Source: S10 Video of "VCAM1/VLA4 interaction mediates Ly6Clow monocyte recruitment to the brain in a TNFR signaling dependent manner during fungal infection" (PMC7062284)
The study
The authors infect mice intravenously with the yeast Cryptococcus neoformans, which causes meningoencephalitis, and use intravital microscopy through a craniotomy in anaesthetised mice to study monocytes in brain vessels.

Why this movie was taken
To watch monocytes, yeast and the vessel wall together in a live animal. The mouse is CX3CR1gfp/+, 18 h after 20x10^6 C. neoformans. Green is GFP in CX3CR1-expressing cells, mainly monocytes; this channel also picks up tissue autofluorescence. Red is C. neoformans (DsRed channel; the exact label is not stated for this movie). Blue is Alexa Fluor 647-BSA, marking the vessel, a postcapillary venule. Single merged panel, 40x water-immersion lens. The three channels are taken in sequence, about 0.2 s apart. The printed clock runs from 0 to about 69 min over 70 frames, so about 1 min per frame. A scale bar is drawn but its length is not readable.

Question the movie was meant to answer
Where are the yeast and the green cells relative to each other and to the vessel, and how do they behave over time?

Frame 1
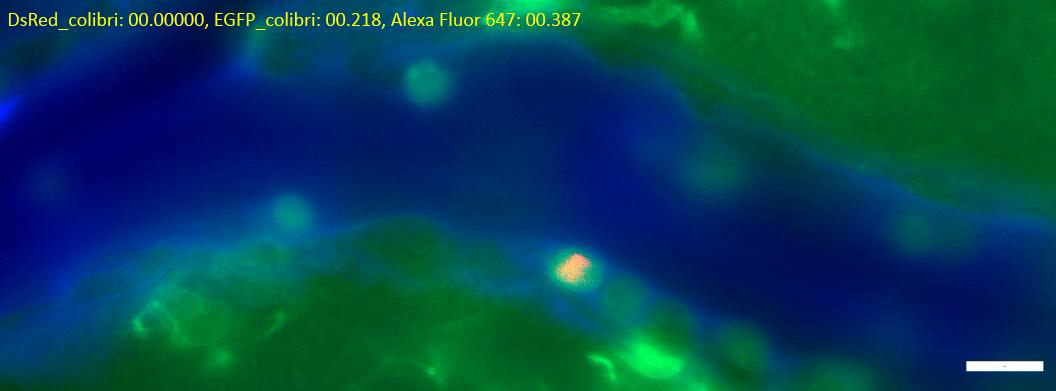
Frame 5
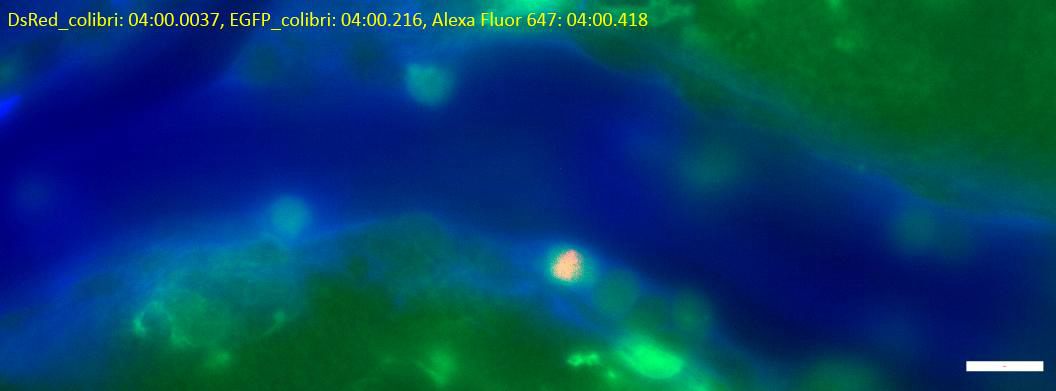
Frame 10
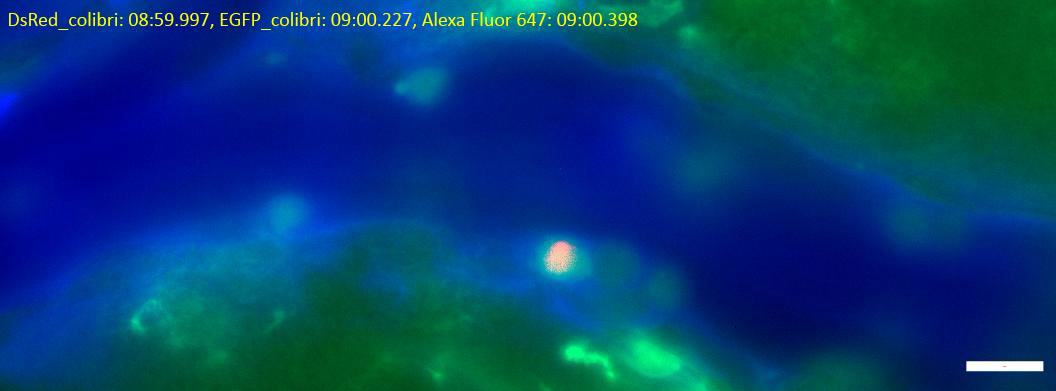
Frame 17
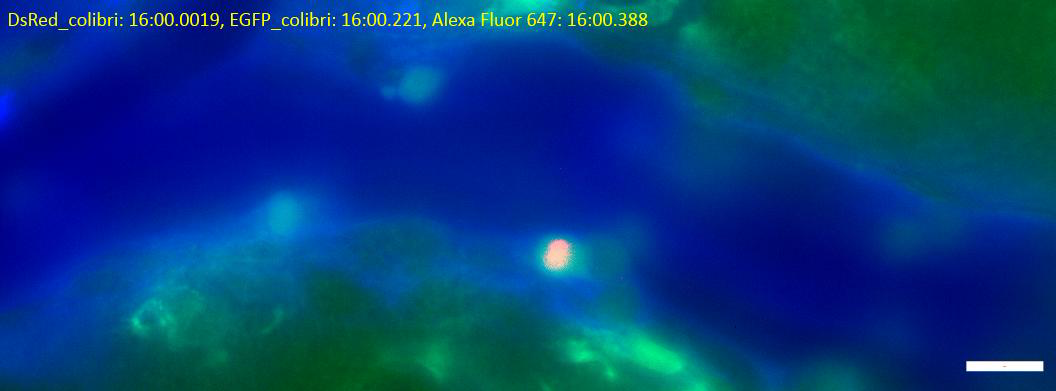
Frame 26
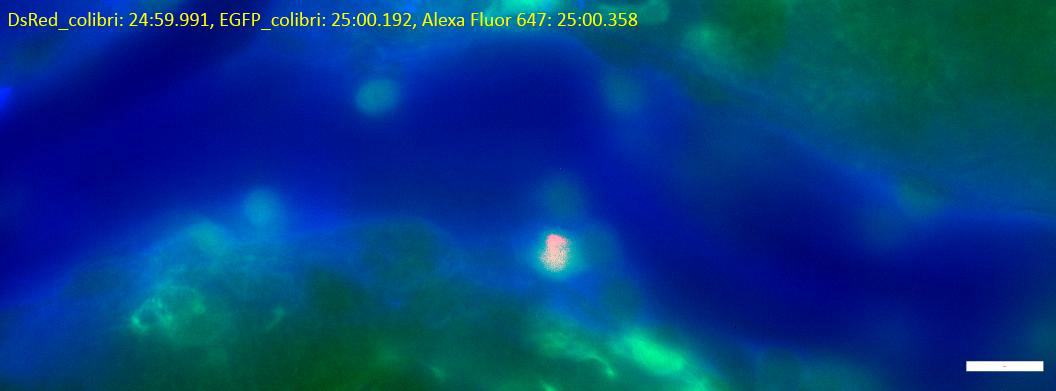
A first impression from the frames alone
Albumin signal spreads outward from one wall, while deep tissue on the yeast side changes less. Frames: in the close-ups the albumin-channel signal is at first a band hugging the wall. By about 15 min it reaches well into the tissue, and by about 50 min it covers most of the region and then changes little. Nearest the wall stays brightest throughout, so a gradient is kept. The deep tissue below the infected cell stays comparatively dark in this channel. Fading autofluorescence changes the tint but cannot add albumin-channel signal. Inference: a local, one-sided barrier leak that approaches a plateau, on a wall carrying few cells with no visible yeast, so any leak would not be centred on the one visible yeast. Photodamage, a leaking vessel above or below, dural leakage from the craniotomy, recent tracer injection and display scaling are alternatives.

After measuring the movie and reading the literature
Blood albumin signal spreads beyond both venule walls
In one infected mouse, over about 50 minutes, fluorescent albumin meant to stay in the blood appears in tissue along both walls of one brain venule, reaching further on one side, but the movie cannot say whether infection, surgery or light caused it.

What cannot be tested comes first: there is one venule in one mouse, and no uninfected, low-light or repeat recording with labelled albumin. None of five other movies opened shows that tracer. The cause of what follows is therefore open.

The dye is albumin given to paint the inside of the vessel. In frame 1 the tissue beyond a thin band at each wall carries no blue beyond bleed-through from green. It then fills. Tissue 5-40 px beyond the upper-right band climbs from 1.5 to 96 levels by frame 52 and stays there; at 80-120 px it starts only after about 12 min and reaches 57. Arrival is later with distance in every bin, 4 to 28 min. All 22 wall segments and all 219 initially dark blocks rise; 22 and 194 of them by more than the lumen. Landmarks hold within 1 px, although the venule edge moves up to 8 px late. A uniform brightening cannot do this. Overtaking the lumen, a stronger proof, is seen in only one of three spots and in no segment mean.

The one-sided reading fails. The yeast-side wall begins equally dark and is level or ahead for 12 min. It then plateaus lower, and its deep strip stays dim, which caught the first reader's eye. Nor is the leak clearly centred on the visible yeast: early gain is smaller near that cell, yet late gain on that wall is larger towards it, peaking about 120 px away. That mixed result leaves a late contribution possible.

Inference: albumin has left the blood. An inflamed venule, a skull opened in the same preparation and some 70 light exposures are all candidates. The lumen brightens about 45% in 15 min, so dosing may have been recent. The slow spread should not be called diffusion: a proportional rise emerging above the display's black level fits as well or better in two of four profiles, and a widefield plane mixes depths.

The paper is silent on leakage in the passages searched, and Fig 6B shows the early, clean state. Venular albumin leak is documented in cerebral malaria, and dye leak at capillaries holding C. neoformans has been quantified. What remains is a new instance of a known event, and a caution: in this recording the albumin label stopped marking the vessel boundary within tens of minutes. Recording uninfected mice, at matched and lower light, would decide the cause.

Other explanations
1) Infection-opened venule. For: 18 h after a large inoculum, adherent cells, precedent (PMC3486917, PMC12904584). Against: untested, no uninfected albumin movie. Infected still in S5 Fig B (AF647 antibody 10 min before imaging) shows a sharply bounded vessel, but a single still with another tracer.
2) Open craniotomy or repeated light. For: skull drilled and opened in the same preparation, about 70 three-channel exposures. Against: nothing direct; no dose control.
3) Recent tracer injection. For: tissue at zero in frame 1, lumen up about 45% in 15 min. It sets the start time; a permeable wall is still needed.
4) One-sided leak (first reader). Against: lower wall equal or ahead for 12 min. Unequal plateau and depth remain.
5) Leak centred on the visible yeast-carrying monocyte. Against: lower-wall early gain (frames 1-8) is smaller nearer that cell (Spearman with distance +0.73, p=0.005, 13 overlapping-tissue segments, not independent). For: by frame 52 total gain is larger towards it (-0.75, p=0.003), though the peak (84) lies about 123 px away and segments beside it are 63-65. Upper wall: no relation (-0.05 and +0.40). So not a clear hot spot, but a late contribution is not excluded.
6) Pseudo-front from display black level. Partly live: a clipped proportional rise fits as well as diffusion at UR2 (RMSE 5.17 against 5.19) and better at LOWmid (2.9 against 6.9), worse at UR (6.5 against 5.5) and LOWright (7.6 against 5.7). The rise is secure; a travelling diffusion front is not.
7) Drift, saturation, bleed-through, fading green: rejected as the main cause.
8) Another vessel or dural source: not excluded for the far corner.

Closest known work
Nearest: PMC3486917 (passages opened): cerebral malaria; intravital imaging with labelled BSA/Evans blue shows leakage from postcapillary venules, not capillaries, with uninfected controls. Same vessel type, tracer class and readout; different pathogen.
PMC12904584 (passages opened): C. neoformans in mouse brain; dye leakage quantified at capillary loci with against without fungus, and states the fungus is known to compromise the barrier. Same pathogen; capillaries, fungus-centred.
PMC3118350 (passages opened): FITC-albumin leakage from pial arterioles and venules in cerebral malaria, measured 15 min after injection in mice with an implanted closed window.
PMC4969284 (passages opened): review; labelled BSA as vessel marker; Candida barrier leak at day 3.
PMC6607624, PMC10171644: search abstract only.
Left as new: one minute-by-minute, two-walled profile of labelled albumin outside a venule in C. neoformans infection, cause unknown.

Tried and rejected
Drift, saturation, colour bleed-through and a uniform offset or gain: rejected as the main cause. Overtaking the lumen as general proof: withdrawn, 1 of 3 spots and 0 of 22 segment means. Uniform leak along the wall: withdrawn; lower-wall early gain runs 20-38 and late gain 48-84. Simple diffusion: fits give 4-8 px2/s at the upper wall, about 0.07-0.14 um2/s if the 76-px bar is 10 um as in the Fig 6 legend, 0.3-0.5 if 20 um. From memory, albumin in brain extracellular space is near 16 um2/s, so free spread in tissue would be at least 30 times faster; the search for a source returned none, and no constant should be quoted. Searches for light- or craniotomy-induced leak gave no direct test. A check returned nothing and was redone as a check.

